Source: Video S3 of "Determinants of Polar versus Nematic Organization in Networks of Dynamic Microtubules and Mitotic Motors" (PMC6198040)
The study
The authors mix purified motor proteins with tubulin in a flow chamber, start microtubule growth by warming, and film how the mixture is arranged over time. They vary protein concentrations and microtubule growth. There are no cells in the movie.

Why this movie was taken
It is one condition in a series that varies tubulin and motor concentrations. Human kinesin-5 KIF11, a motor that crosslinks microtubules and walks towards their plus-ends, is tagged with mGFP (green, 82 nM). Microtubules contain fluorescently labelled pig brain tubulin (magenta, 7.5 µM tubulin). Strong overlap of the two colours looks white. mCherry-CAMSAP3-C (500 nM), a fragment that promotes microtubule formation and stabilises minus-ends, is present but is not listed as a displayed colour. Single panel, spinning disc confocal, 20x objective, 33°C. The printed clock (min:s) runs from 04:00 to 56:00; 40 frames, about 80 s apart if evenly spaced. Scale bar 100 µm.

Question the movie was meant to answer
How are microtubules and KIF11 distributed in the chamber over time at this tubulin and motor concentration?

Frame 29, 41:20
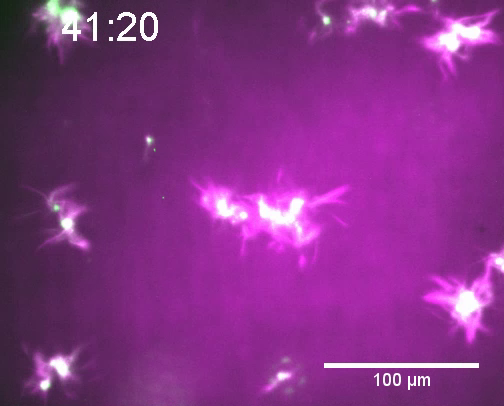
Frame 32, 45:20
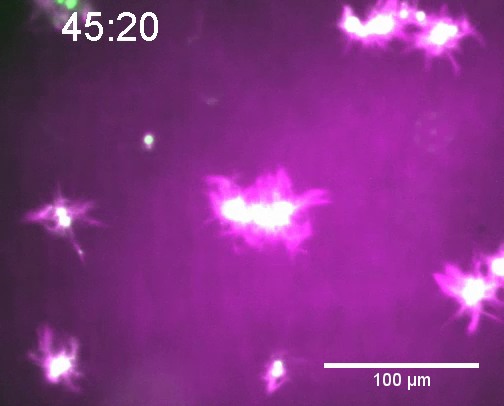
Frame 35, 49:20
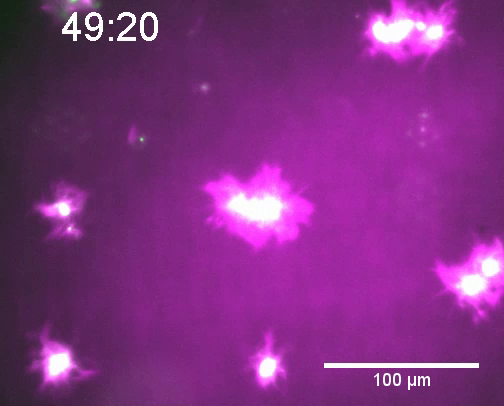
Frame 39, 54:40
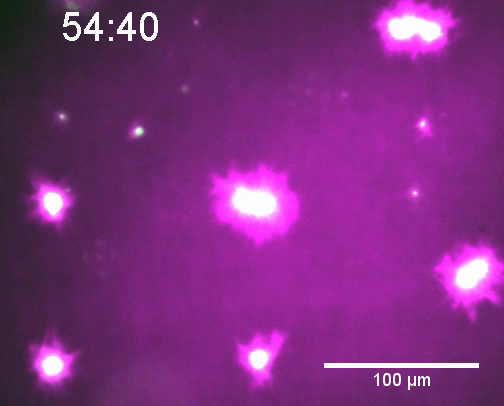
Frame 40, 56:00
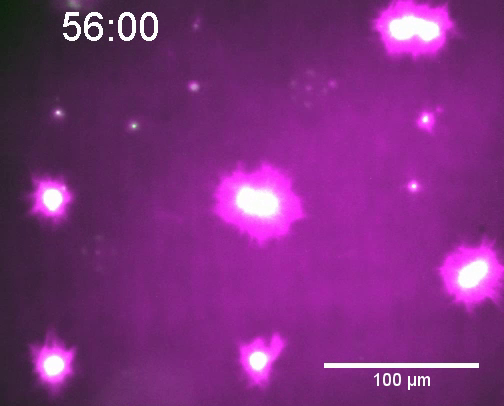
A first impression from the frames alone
The satellite focus travels inward with its tail trailing, which suggests transport along an arm rather than antiparallel sliding. Seen: at 44:00 and again at 48:00 the small motor-rich focus lies on an arm of the left-edge aster, with its own tubulin-rich tail pointing away from the core. It then moves inward and is absorbed by 54:40. The notes explain inward motion by antiparallel overlap between two sets of outward arms. That geometry predicts a satellite tail lying between the two foci. A trailing tail suggests something different: KIF11 held at the satellite's plus-end focus may walk up the large aster's arm towards its plus-ends, hauling the small aster as cargo. This would be a second capture mode that needs no antiparallel overlap and has a different speed limit, one-ended walking instead of two-ended sliding. Filament polarity is not visible, and the outer tail could be the far end of the host arm passing through the focus.

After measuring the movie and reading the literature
Small aster pulled in with arms behind it
In one tracked event a small microtubule aster moves into a larger one with some of its arms behind it, which fits motors at its centre walking along the larger aster's arm, but filament direction cannot be seen and that kind of motor link is already in the authors' model.

The test that would decide this, filament polarity between the two foci, cannot be run on the movie. What follows is one tracked event.

KIF11 gathers plus-ends, so each aster is a motor-rich plus-end focus with minus-ends outward. The first reader saw a small focus enter the left-edge aster with its tail behind it and proposed a second capture mode that needs no antiparallel overlap.

The inward motion is real. The focus stalls at about 25 um in frames 31-32, closes to 8.3 um by frame 37 and is absorbed by frame 38. An arm points away from the core in 6 of 6 frames from 31 to 36; in frame 31 it can be traced for 20 um. A rear tail in frame 28, before apparent contact, and two splayed rear arms in frame 34 argue that at least part belongs to the satellite.

The picture is less clean than described. Tubulin also lies on the core side in 6 of 6 frames, and is brighter than the rear arm in two. It may be host arm, satellite arm or both. The tail shortens to about 8 um by frame 32, and some later arms point sideways. Before frame 31 the track is erratic, including 123 nm/s, faster than either motor mechanism allows, so drift or a misidentified peak is likely there.

Speed does not decide. The closing rate of 27-55 nm/s spans KIF11 gliding at 82 nM, about 36 nm/s by eye from Fig S2E, yet two-ended sliding under load could give the same. The second tracking method gives different single-interval values.

The authors' polarity-coded simulation offers two captures. One begins with arms mainly behind; the other has arms mainly in front and gains antiparallel links as it closes fastest. Both orientations therefore occur, and my link counts cannot separate bridging links from links inside arms. In the main movie, other foci are joined by arms between them (frames 22-23), so trailing is not the rule.

The mechanism proposed is not new. The paper states that end-side T links turning into end-end V links dominate the aster state and draws the T link in Fig 4C. Fig 3E shows only stills outside this event. End-held hauling is also published for kinesin-14 clusters and dynein-NuMA, and aster merger for several motors including Kif11.

Verdict: inward motion with rear arms is seen once; hauling from the plus-end focus is the favoured but untested cause; what is new is one described example of a known kind.

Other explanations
1. Antiparallel sliding alone, satellite arms facing the core. FOR: core-side tubulin 6 of 6 frames; simulated event B approaches arms-first with antiparallel links rising; speeds below 72 nm/s after contact. AGAINST: rear arms in 6 of 6 frames, though these do not exclude front arms as well. About 20%.
2. Tail is the far end of the host arm. FOR: nearly collinear in frame 31 (0 and 160 deg); the tail shortens abruptly by frame 32. AGAINST: rear tail in frame 28 before apparent contact; two splayed rear arms in frame 34. About 15% for frame 31, 5% for frames 34-36. It would not by itself explain the motion.
3. Host arm shortening or rearrangement carries the focus. FOR: the host reshapes strongly in frames 28-33. AGAINST: nothing decisive; not separately measurable. About 15% as a contributor.
4. Drift, defocus or out-of-plane motion. FOR: 123 and -72 nm/s before frame 31, faint frame 29. AGAINST: distance falls in all five intervals from frame 32 to 37, ending in merger. Likely for frames 25-30; under 10% for 32-37.
Contributions can overlap.

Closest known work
Nearest: PMC6198040 (source, opened): same motor and movie, with end-on-side T links as the dominant aster mechanism. Left over: one described satellite capture with arm orientation and speed.
PMC6037785 (opened, passages): microtubules or bundles transported along others by end-dwelling kinesin-14 quantum dots during aster formation. Different motor and polarity; not small asters.
PMC11812572 (opened, passages): dynein/dynactin/NuMA hauls a microtubule by its minus-end from a single anchoring point so that it dangles. Same one-ended haul; different motor, no aster.
PMC10881172 (opened, passages): dynein-dependent transport along microtubules towards aster poles in egg extract; different system.
PMC10014072 (opened, passages): aster mergers with K401, Kif11 and Ncd, speed rising with separation and motor speed; no tail orientation in the passages read.
Not opened: PMC11962486 (seen in search only); Head 2014, Nedelec 1997, Surrey 2001 (cited by the source).

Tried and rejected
Speed as a discriminator: rejected; the two tracks disagree per interval and the values fit both mechanisms. Simulated event A after frame 80: the tracker jumped and distance rose, so its printed mean of 8.6 nm/s is not used; frames 70-80 give about 20 nm/s and event B frames 115-121 about 32 nm/s by the 25 s Cytosim counter (arithmetic on). Simulated link counts as proof of bridging link type: rejected, because the strip includes links within arms; at frame 80 only 1 parallel-coded pixel remained against 7 end-link pixels. Right-edge merger: large saturated cores, no usable tail orientation. Upper neighbour: seen by eye, not measured. Captures in frames 14-25: arms lie between some foci (frames 22-23), so trailing is not the rule; no census was made.

